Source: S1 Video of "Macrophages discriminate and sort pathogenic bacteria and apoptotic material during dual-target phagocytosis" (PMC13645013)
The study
The authors use confocal and live-cell imaging to ask how macrophages take up bacteria (Pseudomonas aeruginosa), apoptotic cells, and apoptotic cells with bacteria attached to them. They use mouse bone marrow-derived macrophages (BMDMs), human monocyte-derived macrophages and the RAW 264.7 macrophage line.

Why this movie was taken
It belongs to the first part of the study, where each target is given to macrophages separately. Here a live BMDM, grown from BALB/c mouse bone marrow with M-CSF, is filmed with P. aeruginosa alone, with no apoptotic cells added. The bacteria are strain PAK; for infections with bacteria alone the methods give 40 bacteria per macrophage. It is a single greyscale panel that looks like transmitted light, with no fluorescent marker visible; the paper does not state the imaging mode for this movie. There are 151 frames. The frame interval, total duration and scale are not given, and no clock or scale bar is visible in the first and last frames.

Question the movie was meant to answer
How do the shape and surface of a living macrophage behave over time when bacteria are around it, and what happens where the cell and bacteria meet?

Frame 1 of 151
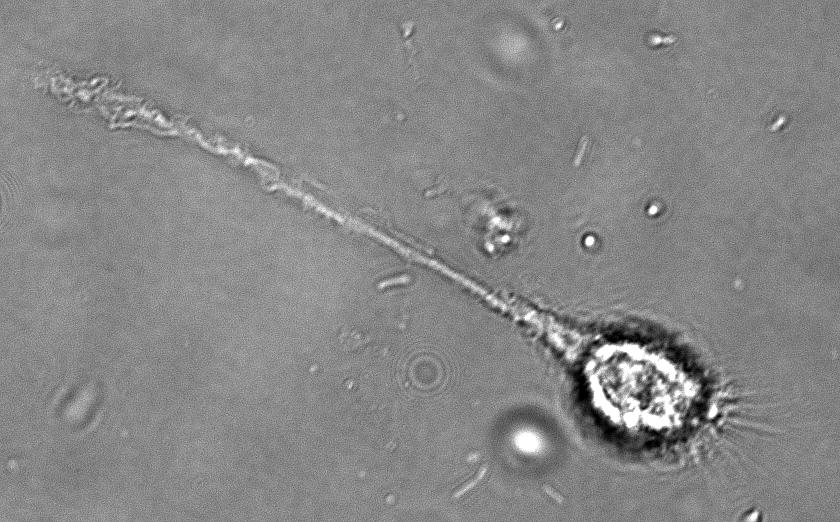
The system is a single bone marrow-derived macrophage sharing its dish with *P. aeruginosa*, a motile rod-shaped bacterium. Macrophages are known to probe their surroundings with actin-driven filopodia and ruffles. When surface receptors bind a bacterium, local actin assembly pushes membrane around it and seals it into a phagosome, which then matures by fusing with lysosomes. With no apoptotic cells present, the movie tests how the macrophage's own surface behaves and deals with bacteria at points of contact.

At the start the macrophage is strongly polarised. Its body is thick and compact, refracting light strongly around a granular interior that probably holds the nucleus and many vesicles. From one pole it extends a thin process several body lengths long, which widens into an irregular, ruffled or beaded end. The opposite pole carries a fan of fine spikes, either exploratory filopodia or retraction fibres left where the edge pulled back; one frame cannot say which, nor which end leads.

Rods the size and shape of bacteria lie around the cell, some close to the process and body; some compact bright spots may be bacteria seen end-on. None is clearly being engulfed. A bright spot at the base of the spikes could be a bound bacterium or a granule.

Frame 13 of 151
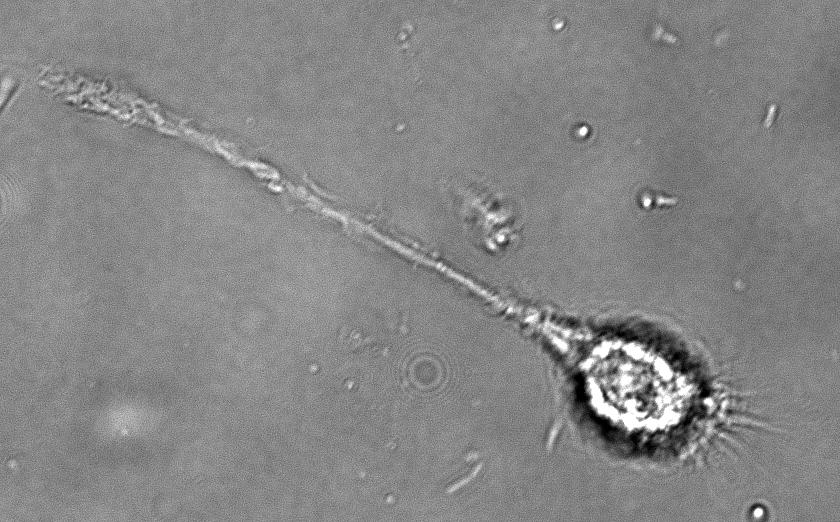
The macrophage holds its position and remodels its surface in place. Its body has not moved, yet the far end of the process keeps changing: loose beads and folds give way to a broader, finely textured strip, probably as actin-driven ruffles form and collapse. Bright granules inside the body also rearrange, as expected of vesicle traffic. The spikes at the opposite pole shift and fan out slightly but stay rooted. With no body retreat, they are not being newly laid down as retraction fibres, though older fibres remain possible.

Contacts with bacteria look brief so far. One rod lies across the process and is gone soon after, with no membrane seen rising around it. By the end another rod lies against the flank near the base of the process; one frame cannot show whether it is bound. A free rod above the cell shortens into a bright dot, supporting the idea that some dots are bacteria seen end-on. No uptake is visible.

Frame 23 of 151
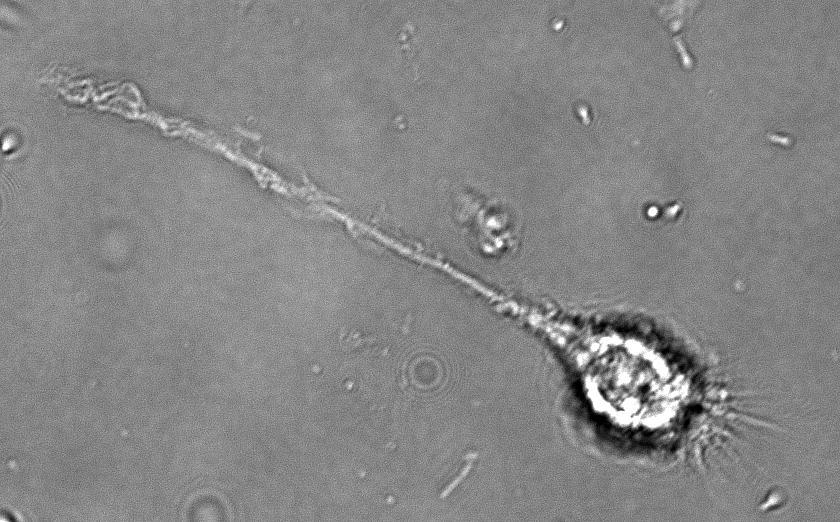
The macrophage keeps reworking its edge while its body stays in place. At the far end of the process, the fine texture gathers into curved, looped folds, probably actin-supported ruffles curling up; some may close into macropinosomes, but none is seen separating. Granules now crowd the neck where process meets body, and a thin membrane skirt shows along the flank beneath it. At the opposite pole the long spikes persist, while curved folds appear at their base, so this pole is active too.

The rod against the flank was not captured: it was soon gone, and a free rod appeared nearby. A small body beside the flank nearer the spikes dims and jiggles from frame to frame but does not leave. It could be a bacterium tethered above the dish or a small mobile fold; no membrane cup is visible, so uptake cannot be claimed. A bacterium at the process first appears as a dot, then lies as a rod beside it and stays, making it a candidate for tethering. Other dots also tilt into rods in place, probably bacteria anchored to the substrate by one pole.

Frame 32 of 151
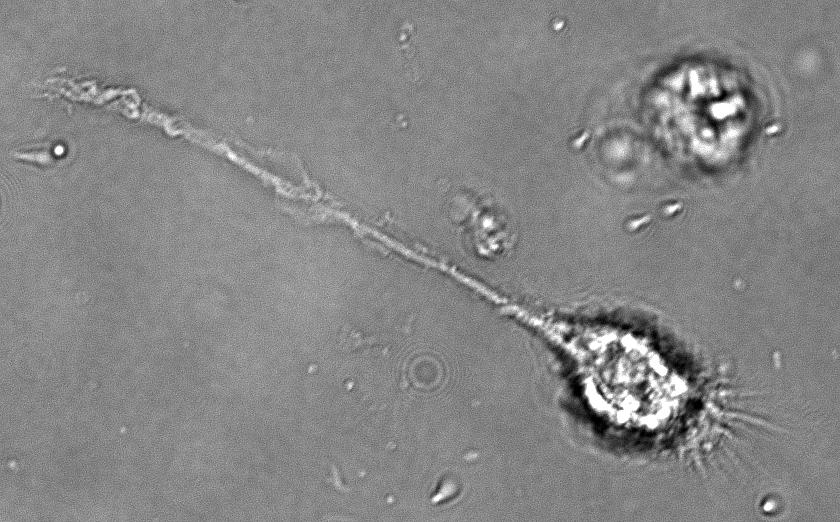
The macrophage stays anchored and keeps redistributing its surface activity. The looped folds at the far end of its process draw into a tighter, frayed strip, while a thin membrane veil stands out farther along the shaft, probably a local actin-supported ruffle. The curved folds at the spiked pole flatten into a fringe as the long spikes persist, and granules no longer crowd the neck so heavily.

The rod proposed as tethered beside the process did not stay in place: it is gone, and a dot-like bacterium, possibly the same one, then sits near the veil for several frames before vanishing. Capture or escape are both possible, as no cup is seen. Two small rods at the body's upper flank are short-lived; they may be bacteria or small ruffles. The jiggling body just above the spikes, in contrast, stays through the interval without sinking in, so lasting contact does occur here, whether it is a bacterium or a fold. Away from the cell, bacteria keep tilting between dot and rod in place, supporting polar attachment.

A large, rounded, out-of-focus body drifts in, probably a detached or dying cell, without touching the macrophage.

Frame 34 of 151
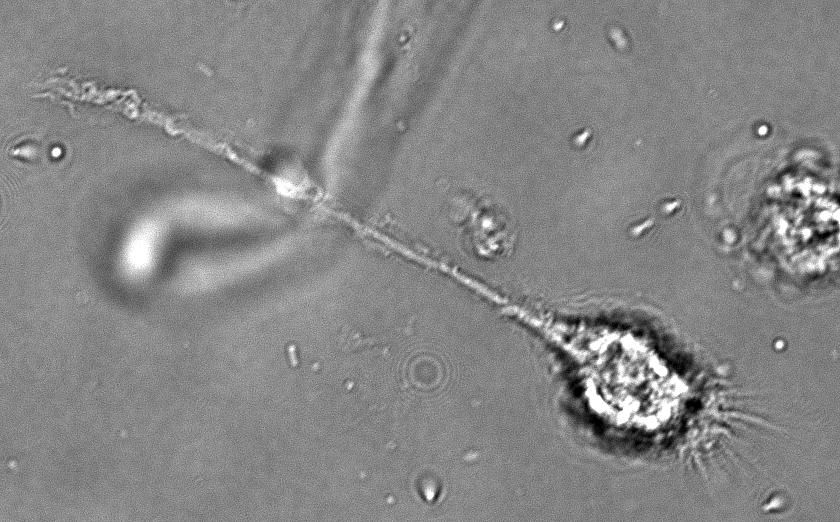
The macrophage stays anchored and keeps nearly the same shape, so this interval says more about its surroundings. Its spikes and the frayed end of its process persist, and the thin membrane folds along its upper flank shift only slightly. An elongated, blurred object now crosses the process, probably a floating cell or debris above it. It arrives too abruptly to be a new protrusion, and it hides the veil, so the veil's fate is unknown.

The rounded cell drifts past without contacting the macrophage. In sharper focus it is granular with rounded surface bulges, which supports a blebbing, dying cell, though its turning could also bring different bulges into view.

Bacteria beneath its path hold their places: a pair of rods stays put, and another bacterium reappears as a dot where it lay before the cell passed. Others also tilt in place, strengthening the case for polar attachment to the substrate. No bacterium is seen being captured by the macrophage.

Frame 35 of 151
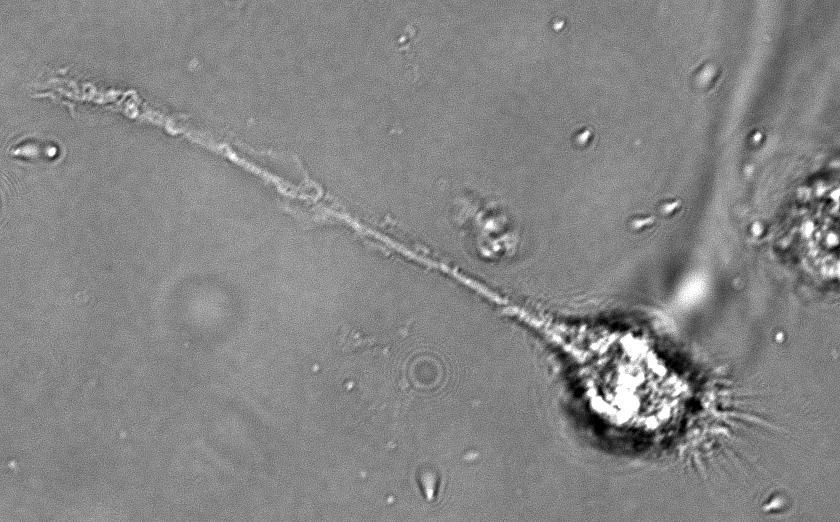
The macrophage keeps its anchorage and shape while the blurred, elongated object sweeps off its process and arrives over the upper flank of the body within one frame. That is far faster than a macrophage could extend a protrusion, so it is probably floating material carried by flow. Its bright tip overlaps the cell edge, but it lies out of focus, so contact cannot be claimed and no membrane rises to meet it.

The uncovered process is intact, and a thin membrane veil with a small looped fold stands at mid-shaft. The veil therefore survived or quickly re-formed, consistent with continuing local actin-supported ruffling. Inside the body, bright granules now fill more of the centre, probably through vesicle movement, though a slight focus change could contribute.

The spikes persist. The rounded cell drifts farther away, carrying a bleb-like body at its edge. The nearby bacterial pair stays put, tilting only slightly, and no bacterium is seen being taken up.

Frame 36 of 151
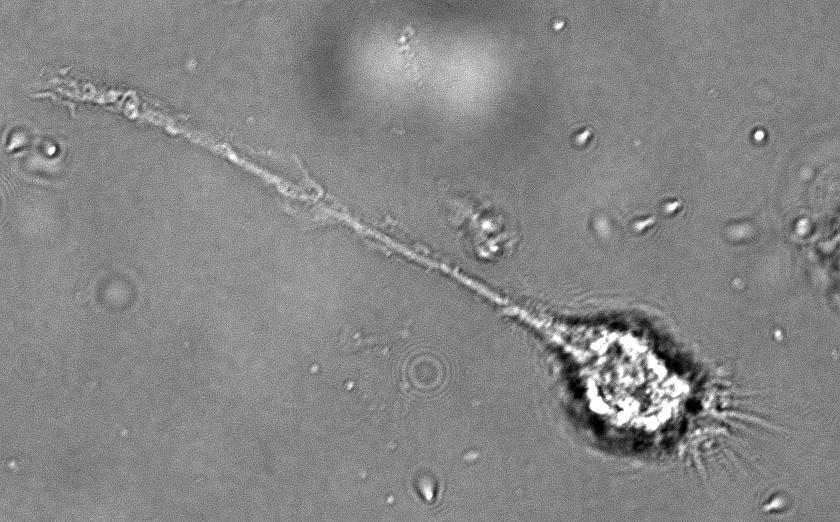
The macrophage remains anchored, and its upper flank comes through the encounter unchanged. The blurred object has left within one frame, exposing the same smooth, thin folds with no cup, tether or adhering material. That fits floating material that was never captured.

Bright granules again form a ring around a darker, finely textured centre. The central filling noted last frame has reversed, so it was more likely light bent by the overlying object or a focus change than real vesicle traffic.

Along the process, the looped fold at mid-shaft persists, so this ruffle lasts longer than a single frame, and the far end keeps its frayed, spiky edge. The spikes at the opposite pole also hold.

The rounded cell is leaving with its bleb-like body still attached. Small blurred bodies, probably bacteria above the focal plane, appear beside the bacterial pair, which stays in place. No bacterium is seen being engulfed by the macrophage.

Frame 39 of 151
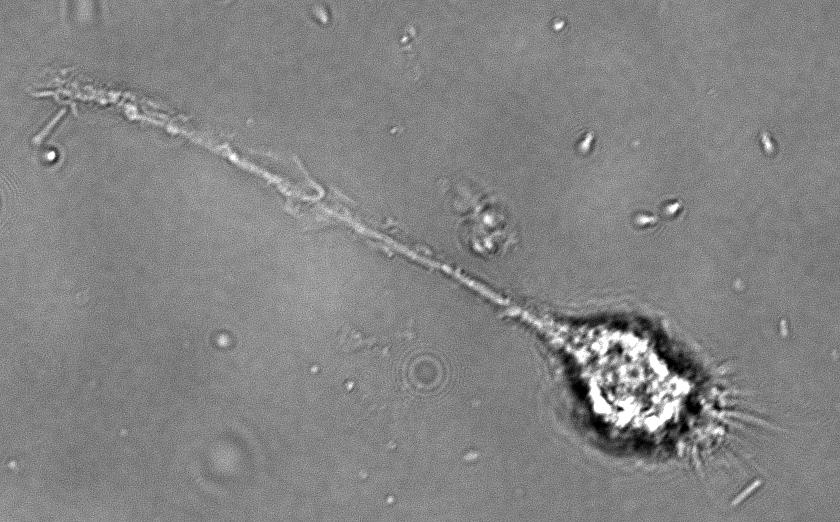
The macrophage keeps its anchorage while actin-driven remodelling probably continues at its two extremes. At the far end of the process, the looped folds flatten into a narrower, finely frayed strip. At the spiked pole, the curved folds break up into a granular, ruffled tuft while the long spikes persist. The looped fold at mid-shaft holds through every frame, so membrane activity is local rather than shared along the whole process.

Bacteria come near both ends without clear capture. A rod suddenly lies between the frayed tip and a stationary, dot-like bacterium, and its near end almost meets the macrophage; one frame cannot show binding. Beyond the spikes, a tilted bacterium now lies flat, near but apparently not held by them. Two blurred rods near the shaft and then the neck are gone within a frame each, probably swimming or drifting above the focal plane. Another bacterium that had sat tilted away from the cell has left, so polar attachment appears reversible. No phagocytic cup is visible.

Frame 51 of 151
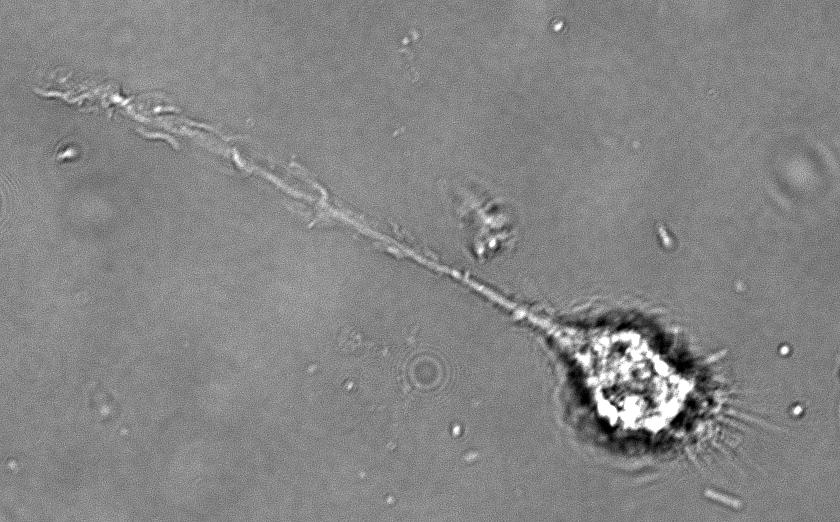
The macrophage shifts its membrane activity from the tip of its process back along the shaft, while its body shortens slightly in place. Behind the frayed tip, thin wavy folds gradually peel away on both sides, and the long-lasting mid-shaft loop holds until late, then opens into a fold with short side spikes. Local actin assembly probably drives this, though slack membrane buckling as tension falls could look similar. At the opposite pole, the granular tuft flattens into a fan of spikes rooted in a thinner fringe.

Contacts with bacteria last longer than before. The rod at the frayed tip swings for four frames with one end near the membrane and is then gone, so it was at most briefly tethered. Late in the interval a blunt rod appears at almost full length on the spiked pole's upper edge within one frame, while the spikes beside it hardly change, and a bright stub begins to show on the flank above it. This looks more like a bacterium settling by one end than a protrusion growing out.

The bacterium beyond the spikes tilts up, then lies flat in a new direction, as expected if one pole is anchored to the substrate. One of the stationary pair leaves. No engulfment is visible.

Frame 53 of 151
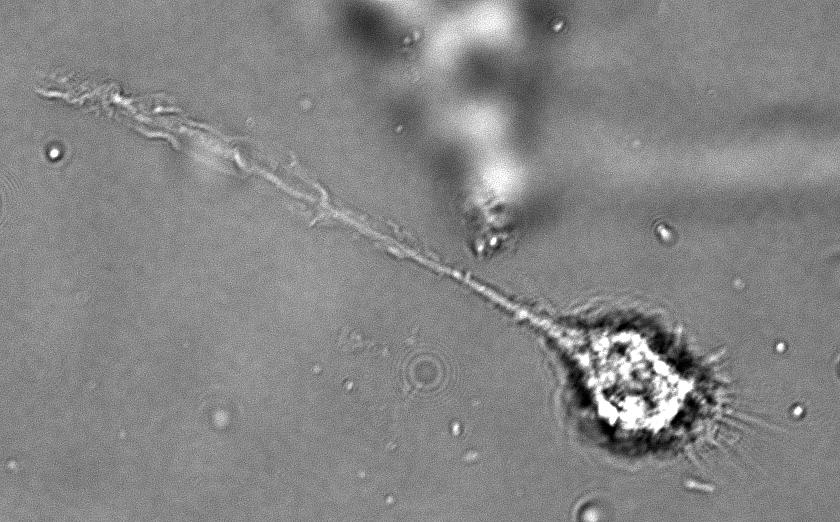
The macrophage holds its shape and anchorage, so most of the change is in its surroundings. The folds along its process and the opened mid-shaft loop persist almost unaltered, so this remodelling is slow on the scale of one or two frames. The blunt projection on the spiked pole's upper edge and the shorter stub above it both keep their places. Their even width sets them apart from the tapering spikes beside them, and the longer one arrived in a single step, so a bacterium held by one end is likelier than a spike, though neither is labelled. No membrane rises around them.

Beyond the spikes, the free bacterium shortens and now lies closer to them, with its far end near where its near end had been. It has probably swung about an anchored pole toward the macrophage, though a short slide is possible. Binding cannot be claimed, as no membrane reaches out to it.

A large, very blurred mass appears within one frame beyond the process, too abruptly for cell growth and probably floating above the focal plane. A blurred, rod-like body also appears beside the outer shaft, perhaps a bacterium passing above it. No uptake is visible.

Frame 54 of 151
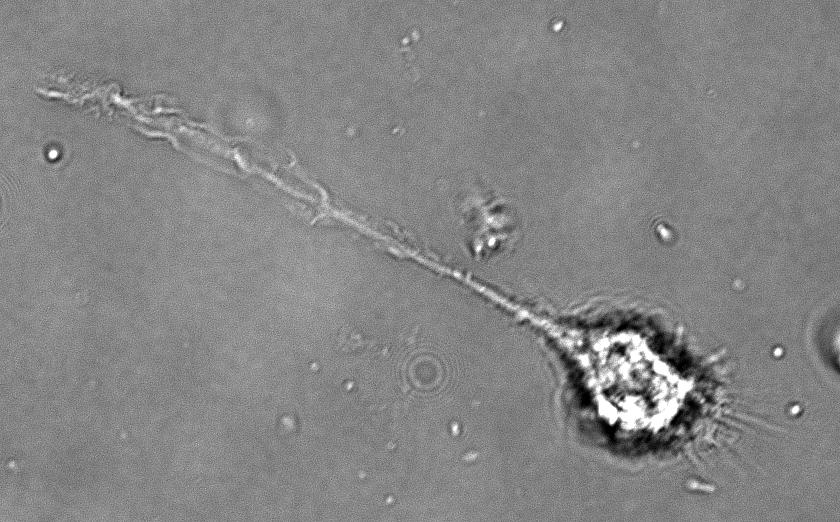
The macrophage keeps its shape and anchorage as the large blurred mass leaves within one frame. The folds along its process, the opened mid-shaft loop, a short side spike on the inner shaft and the fan at the opposite pole are all essentially unchanged. This fits the mass having floated overhead without being held by the cell.

A small, textured clump with two bright spots stays beside the shaft, exactly where the mass's lower end had overlapped it. It is therefore probably a separate body stuck to the substrate, perhaps cell debris or bacteria in a cluster. A gap still separates it from the process, and the macrophage extends no membrane toward it.

The blurred body beside the outer shaft is gone and the folds there are intact, so it was passing by rather than captured. The bacterium beyond the spikes barely shifts, still close but without visible engagement. No uptake is visible.

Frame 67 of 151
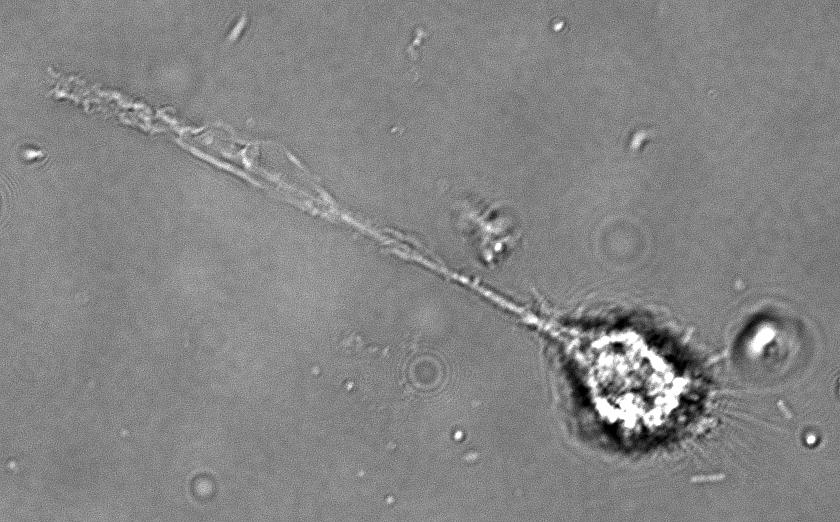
The macrophage stays anchored while it tidies the membrane along its process. Over several frames, the wavy mid-shaft folds draw into a straighter fold on one side and a taut, sail-like veil on the other. The inner side spikes disappear, while the far end thickens into a strip of small loops. Ruffling therefore seems to be moving back toward the tip, probably through local actin assembly with changing membrane tension. Small spikes appear at the neck, and a compact granular tuft re-forms at the base of the fan.

A rounded, granular body overlaps the outer spikes but is not held. It, or a similar one, later comes close to the short projection on the upper edge; that projection was already there, so it did not grow in response.

Two bacteria beyond the spikes change from tilted to flat and stay, suggesting firmer attachment to the substrate. One lies near the spike tips, but neither is drawn inward and no cup forms.

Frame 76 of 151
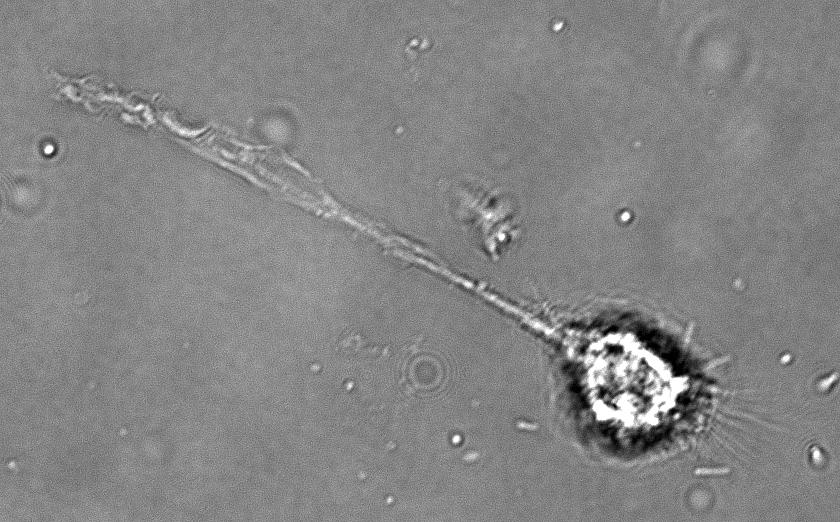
The macrophage stays in place but becomes rounder: its tapered neck shortens, the long axis of the body shrinks, and the tip of the process begins to draw back slightly. Local contraction probably drives this. At the same time a faint skirt stands out along the lower flank, the folds on the upper flank bow slightly farther out, and short spikes multiply at the neck, so protrusion continues alongside; a small focus shift could help reveal the skirt. The granular tuft at the spiked pole thins into a fringe with distinct spikes, while loops near the process tip gather into coarser folds.

The rounded body moves away, returns and then leaves, so it was not captured. Two blunt projections stay on the upper edge throughout and are probably bacteria held by one end. The upper one shows more of its length, from about half to about two thirds that of a free bacterium nearby, so it is becoming more exposed rather than sinking in.

The flattened bacterium near the spike tips tilted up and then left, so its attachment was not lasting. A rod newly appears near the lower flank, with no cup visible.

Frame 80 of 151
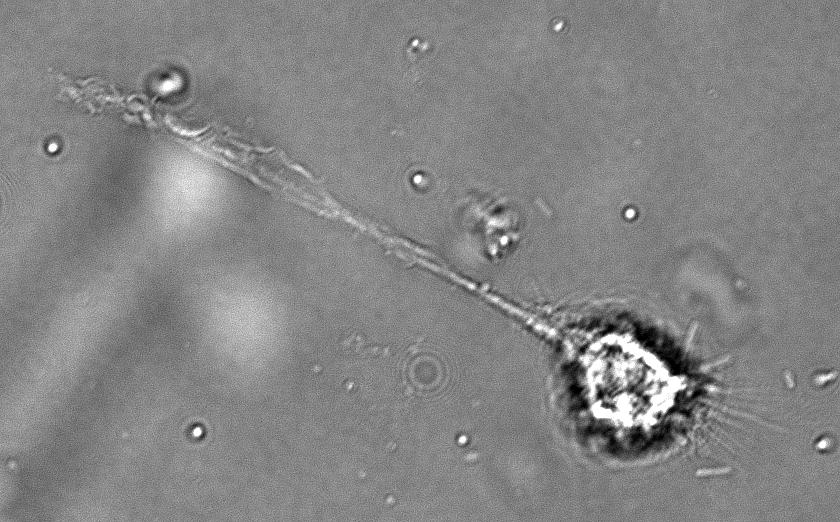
The macrophage holds its shape and anchorage through a burst of traffic around it. The curled folds along its process barely change, and the skirt along its lower flank persists, which makes a passing focus shift a less likely explanation for it.

A compact, rounded body, larger than most end-on bacteria nearby, appears over the process tip, then lies farther along its edge one frame later. It was therefore not held at the tip. It now sits beside a short spike, but that spike was already there, so it is not a response to contact. Large blurred material also arrives, probably floating overhead.

Two bacteria show early steps of substrate attachment: one first seen flat and another obliquely tilted both become dots close to where they appeared, as if standing on one pole. The short rod near the lower flank leaves, while the longer one below the spikes stays with only a slight turn. Of the two projections on the upper edge, the lateral one keeps its place, while the upper one shows more of itself and is now almost as long as the free rod below. If it is a bacterium held by one end, it is being uncovered, the opposite of engulfment.

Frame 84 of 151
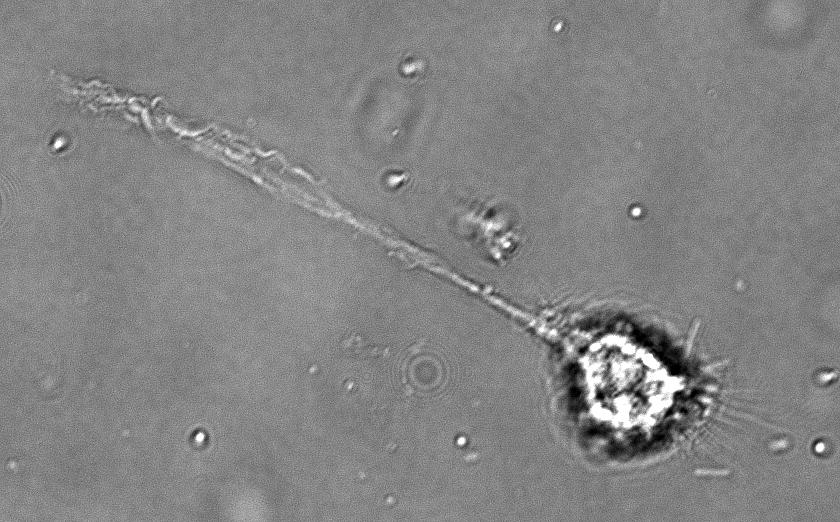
The macrophage concentrates its visible remodelling at the spiked pole, where the base of the fan thickens into a curved, beaded fringe while the long spikes persist. Local actin assembly is probably raising this edge again. The upper blunt projection there now matches the free rod below in length and width, which strengthens the case that it is a bacterium held by one end; the fringe does not rise around it. Along the process, the coarse folds barely change, apart from a short fold near the tip that becomes slightly longer and clearer.

The rounded body was not captured: it lies farther along the shaft one frame later, then is gone, leaving the folds intact. Blurred bodies at the upper and lower flanks also last only a frame.

One dot-like bacterium above the process creeps in small steps before tilting, whereas another near the tip tilts almost in place. *P. aeruginosa* is known to walk upright using type IV pili, so the first may be doing this, though drift is possible. Beyond the spikes, a short rod disappears from its place as one appears nearer the spike tips, perhaps the same bacterium. Contact cannot be claimed, and no uptake is visible.

